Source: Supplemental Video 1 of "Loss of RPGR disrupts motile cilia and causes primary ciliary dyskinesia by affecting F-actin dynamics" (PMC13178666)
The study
The authors examine airway multiciliated cells from patients with X-linked retinitis pigmentosa carrying different variants of the gene RPGR, and from healthy volunteers, to ask what RPGR does in motile cilia.

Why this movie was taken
It is part of the live imaging of cilia in patient cells. Human nasal cells were regrown and differentiated at the air-liquid interface for 8 weeks. The whole filter was stained with wheat germ agglutinin-Alexa Fluor 488, which marks the highly glycosylated motile cilia, and imaged live on an inverted fluorescence microscope; the signal is shown in grey. Three panels side by side: left, CTRL (healthy control); middle, #9 (patient 9, an RPGR variant affecting both the ex1-19 and ORF15 isoforms); right, #28 (patient 28, an RPGR variant whose type is not given in the text available). 300 frames; no clock or scale bar is visible, and the frame interval and playback speed are not stated.

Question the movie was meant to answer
How do the cilia move, if at all, in each of the three samples, and does movement differ between samples or between cells within a sample?

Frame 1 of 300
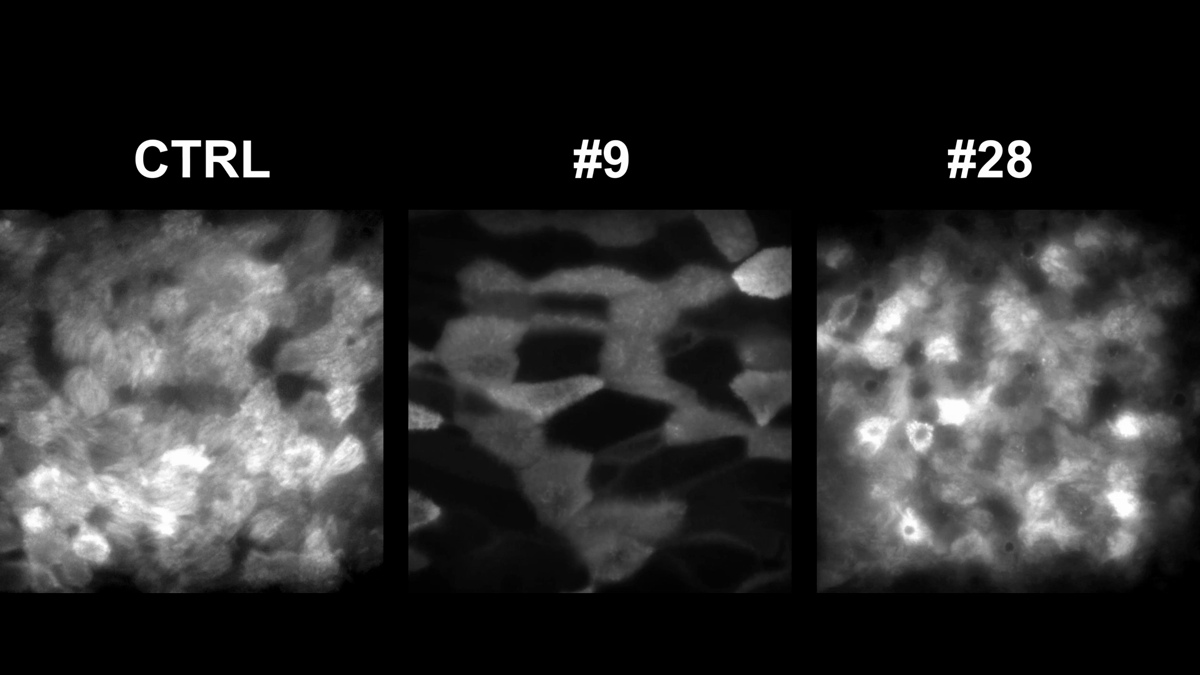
This is a nasal epithelium rebuilt from human cells, with multiciliated cells set among secretory and other non-ciliated cells. In healthy airway, each multiciliated cell carries a couple of hundred cilia, whose axonemal dyneins slide microtubule doublets to bend them roughly ten times a second (about 11 Hz in one set of human bronchial cultures, PMC8469815); coordinated strokes push mucus along. RPGR is known from other work to sit at the transition zone of airway cilia (PMC10968961), the gate at the ciliary base, and helps control what enters the cilium. The movie asks whether cilia lacking normal RPGR still form and beat. Wheat germ agglutinin binds surface sugars on live airway cilia (PMC7468155), but can also label microvilli and mucins.

The control cells carry a dense ciliary carpet: fine streaks run across most apical surfaces, often aligned between neighbours, with few weakly labelled gaps. Patient 9's epithelium mixes broad, nearly unlabelled cells with labelled cells whose borders carry a fine hair-like fringe; in one, short streaks radiate from the centre. These could be short or upright cilia, or microvilli and glycocalyx. Patient 28's cells bear patchy, fuzzy label that could be ciliary tufts; its very bright and ring-like cells may be secretory or carry cilia around a bare centre. Beating cannot be judged from one frame, and each panel is a single field.

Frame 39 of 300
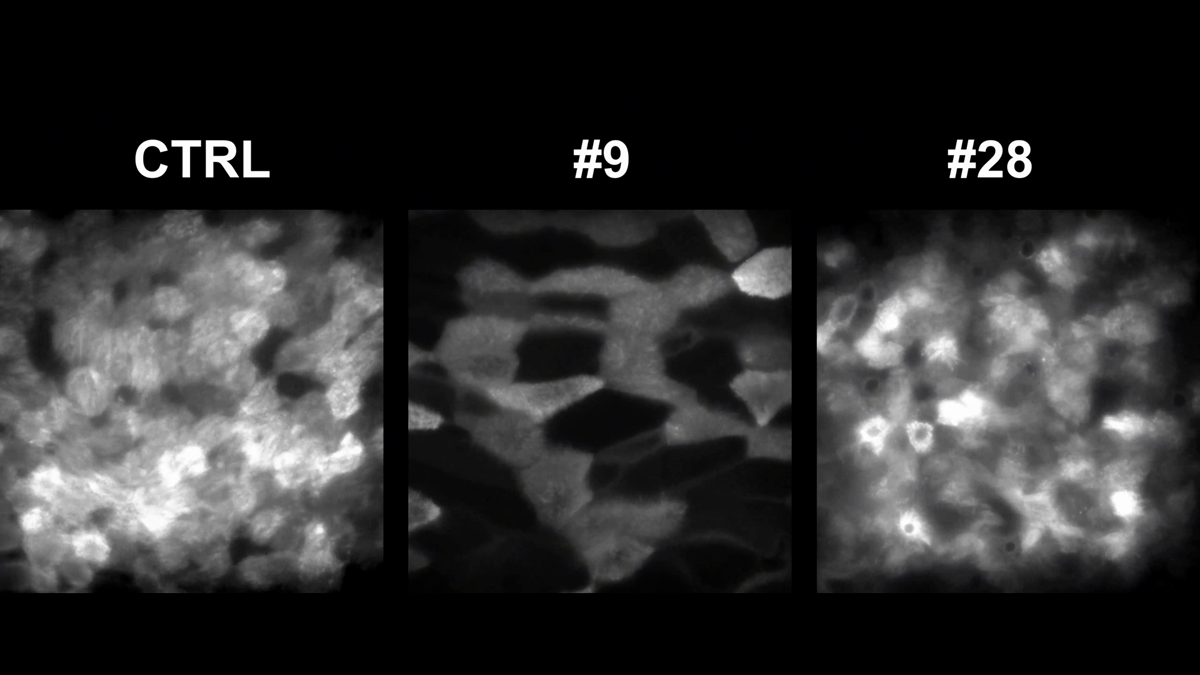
The cilia of the control and patient 28 cells are beating, while patient 9's surface stays still. In the control, the streaks on many cells shift in direction and brightness while the dark gaps between cells hold their place, so the axonemes are bending rather than the tissue drifting. The carpet tends to return to a similar state after about five recorded frames.

In patient 28, a brightly labelled tuft swings away from its bright neighbour and back about four times, and a tuft near the field's edge alternates between compact and stretched. At least some of the very bright cells are therefore ciliated, and dynein-driven bending persists despite the variant. The sample as a whole repeats after about nine frames, so its beat is probably slower than the control's if both were recorded at the same rate; absolute frequency is unknown. Two ring-like cells barely change, but a third sweeps resolvable filaments around a fixed dark centre, so that cell carries motile cilia.

In patient 9, granules and fringes keep their positions. That fits immotile cilia if the fringes are ciliary, but microvilli would look similar, so it does not yet show that motors have failed.

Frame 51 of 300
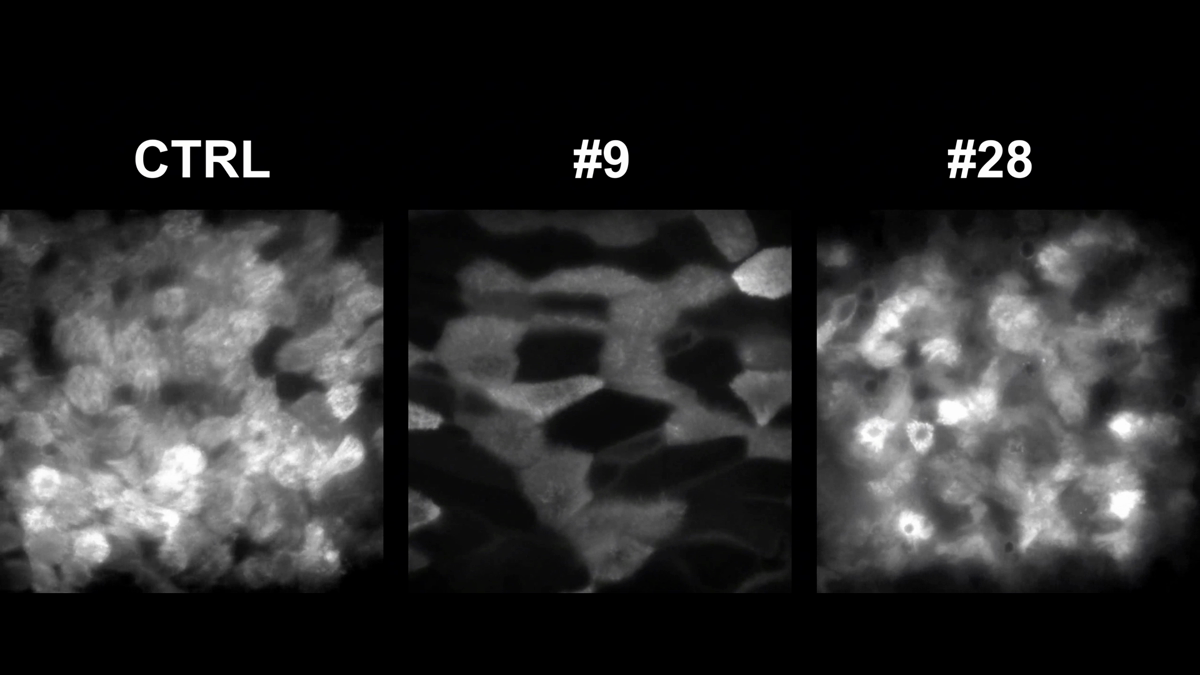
The control cilia are going through repeated stroke cycles. One bright tuft leans out until it merges with the label of the cell beside it, pulls back into a rounded cap, and leans out again, about three times in this interval. This is what dynein-driven bending and recovery would look like from above. Nearby tufts change too, while the dark non-ciliated gaps hold still.

In patient 28, the paired central tufts part and close again only about once, whereas a tuft near the field's edge stretches and recompacts nearly twice. Cells in this sample therefore beat at different rates, and the central pair is slower than the control tuft. The images change by small steps through each of these cycles, so undersampling of a much faster beat is an unlikely explanation, provided the panels share a recording rate. Two ring-like cells keep their outlines; they may carry stiff or sparse cilia.

Patient 9's apical surfaces remain unchanged, granules and fringes included. Persistent stillness makes missed beating less likely, but cannot show whether the fringes are immotile cilia or microvilli.

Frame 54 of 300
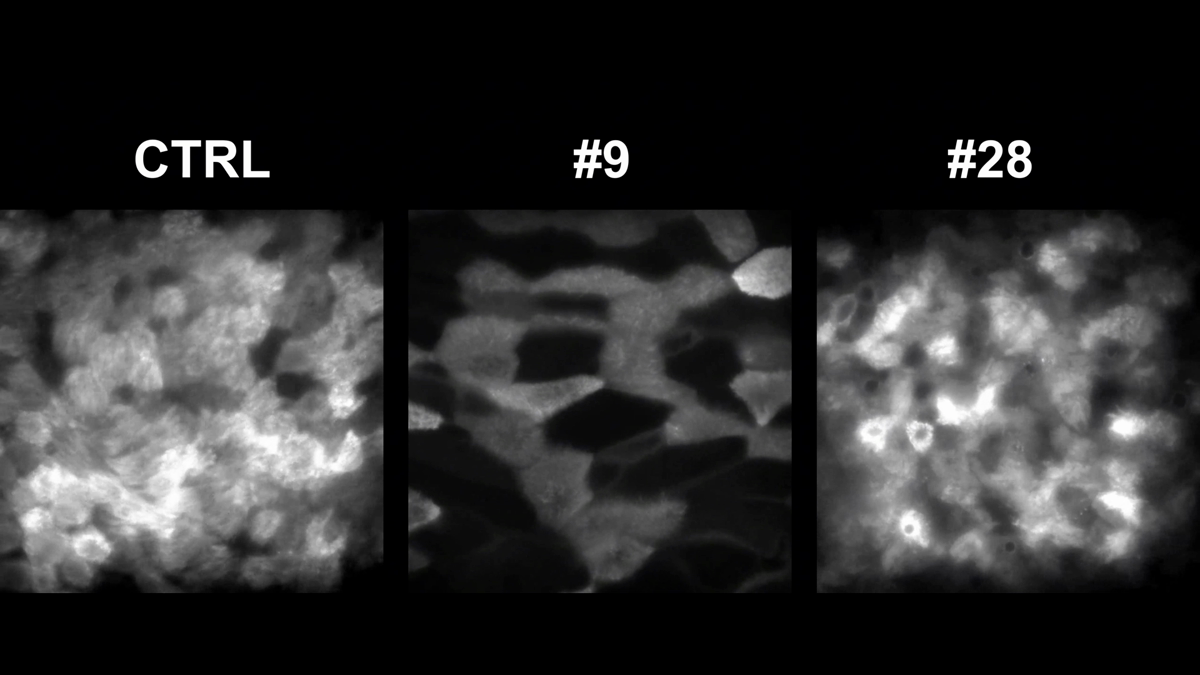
The control's multiciliated cells are at different points in their beat. The bright tuft stays a compact cap at first, then its rim frays and the cilia splay out over neighbouring cells. Meanwhile, a cell beside a dark gap throws long streaks across that gap early on, then draws them back to a sharp edge as the bright tuft spreads. Probably the axonemes look compact when upright and streaked when dynein-driven bending lays them nearly flat. The phase offset could reflect metachronal coordination, but two cells over part of a cycle cannot separate that from independent beating.

In patient 28, one arm of the central pair reaches outward and parts from its partner, and the tuft near the edge stretches and then shortens again. These cilia still bend, but three recorded steps are too short to compare rates, so the slower beat seen earlier in the central pair is neither strengthened nor weakened. Two ring-like cells barely change.

Patient 9's surface remains still, with the same ambiguity about whether its fringes are cilia.

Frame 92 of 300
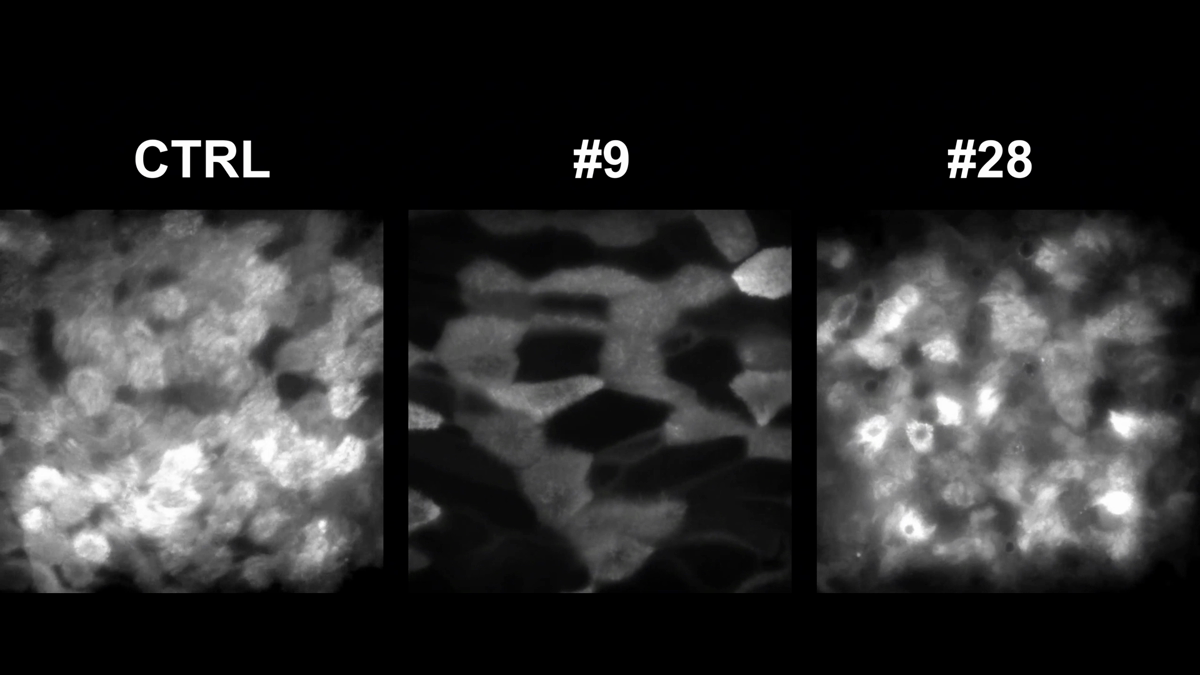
The control's multiciliated cells go through many beats, and neighbours run at different rates. The brightest tuft returns to a cap about every six and a half recorded frames, while the streaked cell next to it gathers its cilia about every four and a half. The carpet therefore alternates between laid-over streaks and separate caps rather than settling into either state. Two neighbours with such unequal rates will drift in and out of phase, so moments when several cells look alike are expected by chance and do not show coordination.

In patient 28, the central pair parts and rejoins about four times, one arm extending and shortening while they touch, at roughly ten frames per cycle. The tuft near the edge is faster, switching between elongated and rounded about every seven. The sample as a whole repeats after eight to nine frames, against about five in the control, which strengthens the case for a slower average beat if both were recorded at the same rate. Two ring-like cells hold their outlines, while the third keeps sweeping its cilia around a still centre.

Patient 9's cells show no visible bending, which extends the evidence for stillness without revealing whether its fringes are cilia.

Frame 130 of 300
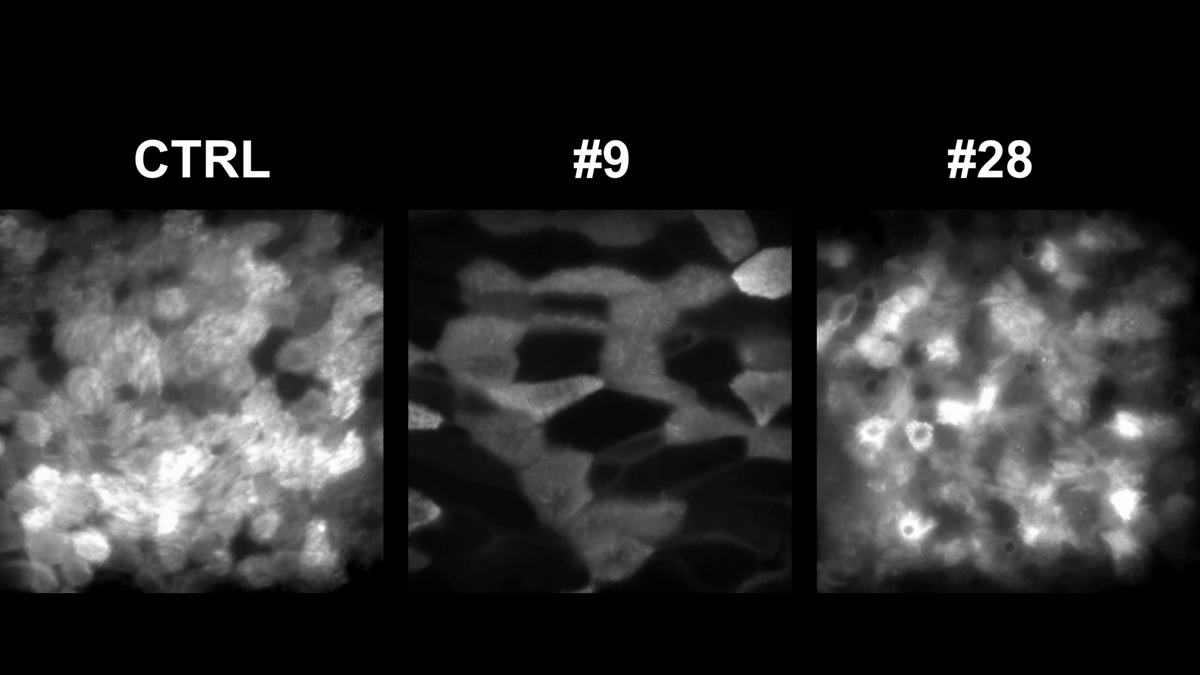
The control's multiciliated cells are still beating, and neighbours bend along a similar axis. In the brightest patch, rounded caps alternate with long, roughly parallel streaks that cross cell borders, about six times over this interval, while a cell beside a dark gap holds a sharp-edged, streaked tuft. Shared streak direction probably reflects aligned basal bodies, as planar polarity sets in other ciliated epithelia. It says more about beat axis than timing, so it does not establish metachronal coordination.

Patient 28's central pair parts and rejoins about four times, changing shape while touching. The edge tuft alternates between elongated and compact, faster than the pair, and a broader tuft ends with frayed margins. Its cilia therefore keep bending, still more slowly on average than the control's, but a shared axis is harder to see among the scattered tufts. Two ring-like cells barely change, while the third keeps moving its radiating cilia.

Patient 9's surface has not changed, down to the granules. Its stillness is now sustained, but whether its fringes are immotile cilia remains unresolved.

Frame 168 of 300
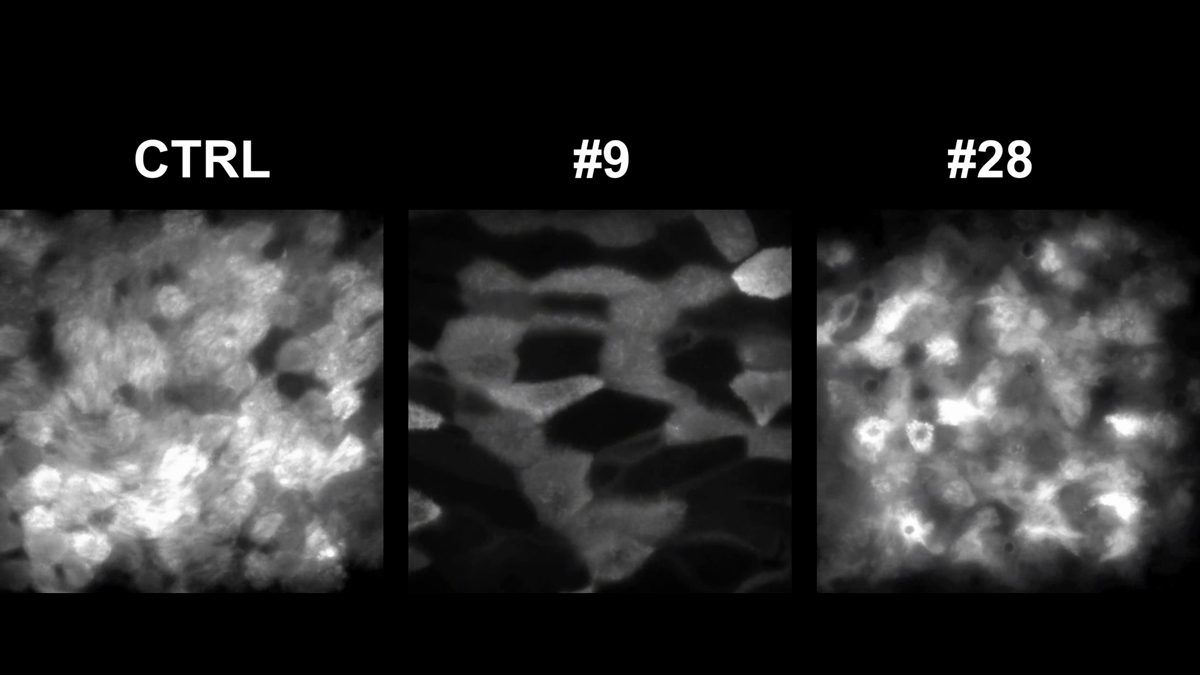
The control's cilia keep beating, but neighbouring cells do not all bend along one axis. The brightest group switches between a narrow upright band and streaks swept sideways over adjacent cells, while beside it the streaks of dimmer cells curve around a rounded tuft. The shared axis I described earlier therefore holds only in patches. Probably basal bodies are aligned locally but not across the culture, or crowded cilia deflect one another.

Patient 28's cilia also keep bending, and their tufts end in different states: the central pair has parted, rejoined and drawn in several times, while a tuft near the edge has gone from a compact patch to a curved, frayed spread. These cells run at different rates, the edge tuft cycling about every seven recorded frames and the central pair about every ten, so they cannot keep step; control neighbours also differ in rate. Two ring-like cells still hold their outlines, and the third keeps bending its cilia.

Patient 9's surface remains still. Fine fringes on several labelled cells do not move, which could be microvilli or short, stiff cilia.

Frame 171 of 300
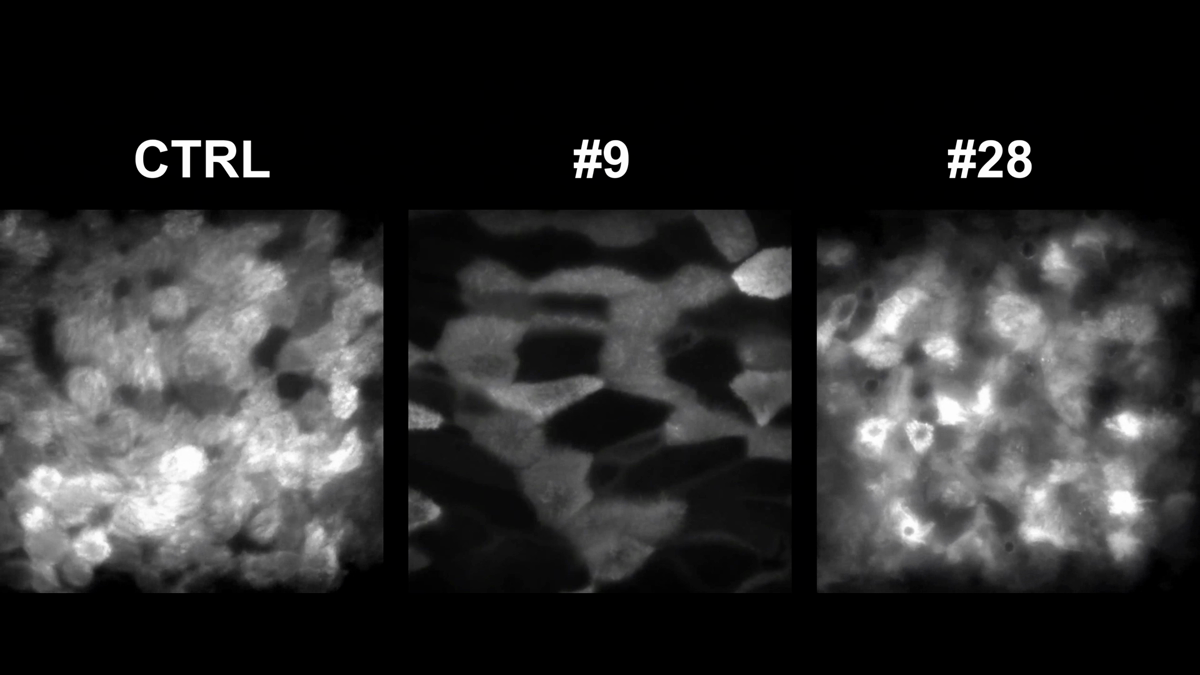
The control's cilia pass through part of a beat cycle, with adjacent cells in different phases. The brightest tuft starts ragged and joined to the streaks of the cell beside it, tightens, and ends as a separate rounded cap while that neighbour's cilia stay splayed. A dimmer cell also gathers from indistinct streaks into a cap, while one bordering a weakly labelled gap first shows a bright crescent, then fans toward the gap. Dynein-driven bending probably tilts the cilia and then brings them more upright.

Patient 28's cilia also move through part of a cycle: one frayed tuft rounds up, the central pair parts, and the curved tuft near the edge draws in. Several of these changes build step by step, as they do in the control, which makes undersampling less of a worry. Three steps cover too little of a cycle to test the slower beat measured over longer intervals. Two ring-like cells stay nearly unchanged, while the third extends a spray of cilia.

Patient 9's surface, fringes included, remains still.

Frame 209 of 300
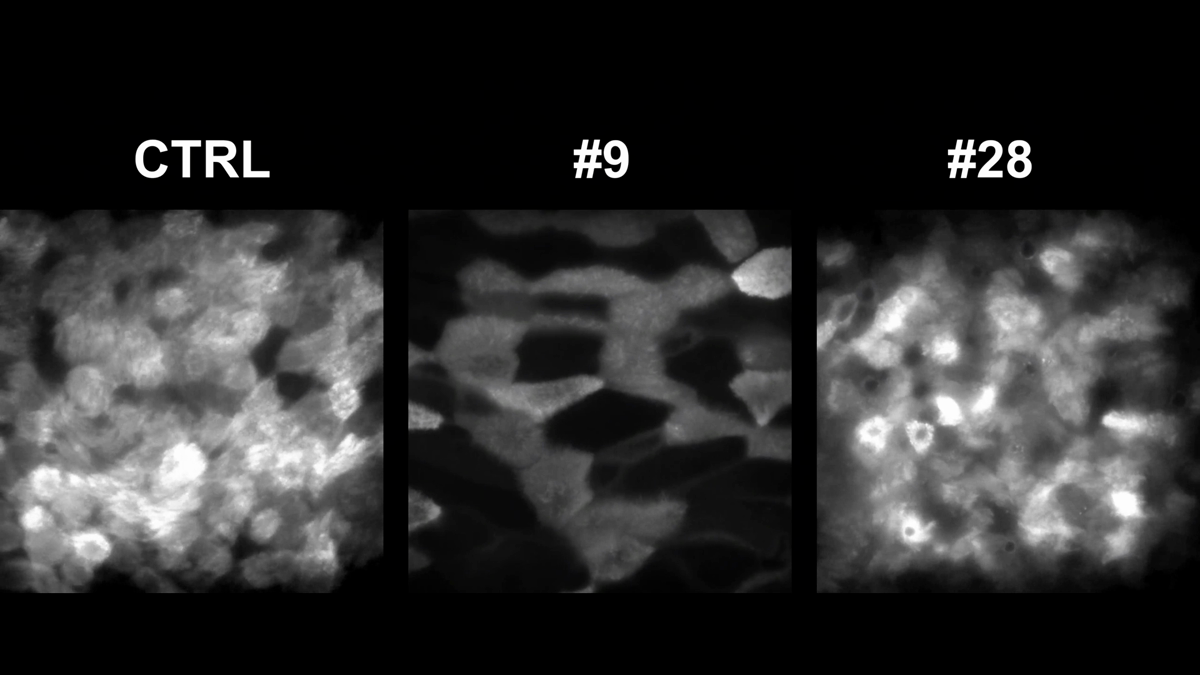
The control's cilia go through repeated excursions, and adjoining cells reshape one another's carpet as they bend. The brightest tuft passes about six times from a closed cap through a hook to a stretched form that joins the cilia of the next cell. That cell's streaks gather to a point more often, about every four and a half recorded frames. The two therefore meet in similar states only at some passes, as independent beating would give, although crowded cilia may still push on each other where they touch. A smaller tuft beside the weakly labelled gap alternates between cap and streak, while one ring-like cap keeps its rim and changes less, so visible movement also varies within the control.

In patient 28, the central pair parts and rejoins about four times, while a tuft near the edge keeps flattening into a narrow bar and rounding up, about every seven frames and without a pause. Two ring-like cells remain nearly unchanged; the third keeps bending a spray of cilia around its dark centre.

Patient 9's surface is still motionless, which adds no new information on whether its fringes are cilia.

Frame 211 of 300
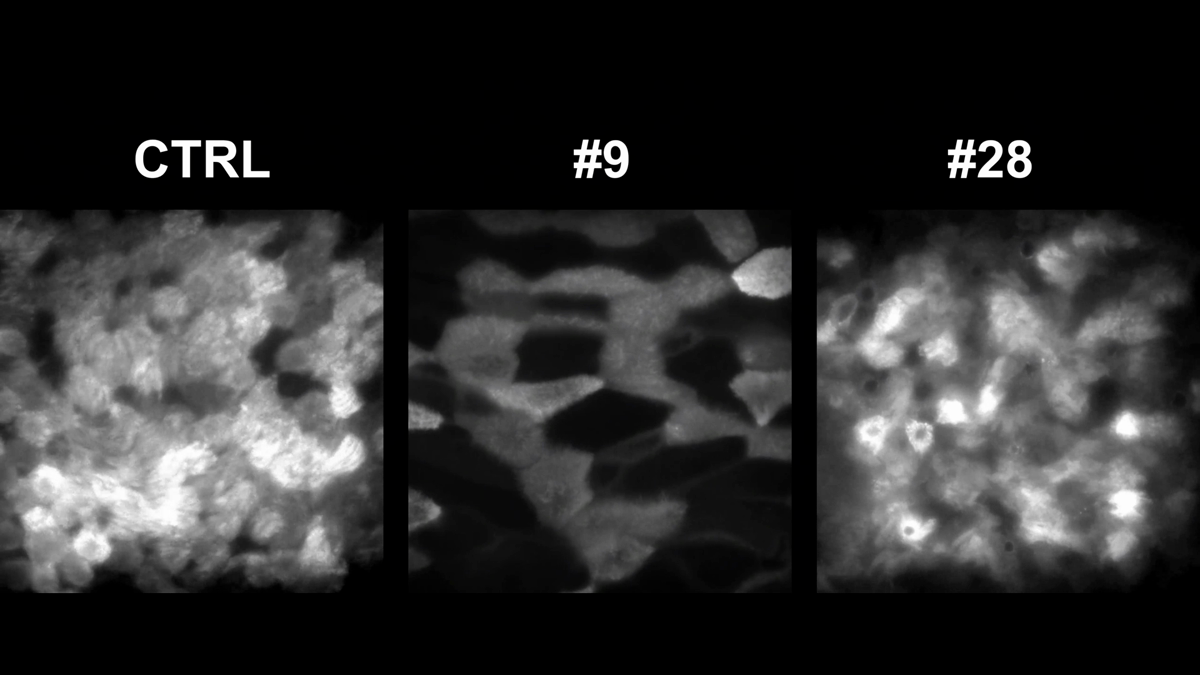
The control's cilia complete a large part of a stroke within two recorded steps. The brightest tuft shrinks from a broad cap to a small hooked one as the cilia of the adjoining cell gather to a bright point. Both then splay into streaks and run together, so these two neighbours tighten and spread nearly in step this time. Because their rates differ, a pass like this is expected now and then and does not show coupling. The ring-like cap beside them keeps its rim while its cilia lean slightly. The bright tuft covers most of its range in one step, so the fastest part of a stroke can fall between images even though the whole cycle is sampled.

In patient 28, the edge tuft shortens from a flat bar and rounds up, as it does in each of its cycles. One arm of the central pair lengthens while the two remain parted. Two ring-like cells hold still, and the third keeps a curved spray of cilia extended.

Patient 9's surface remains motionless over the same steps.

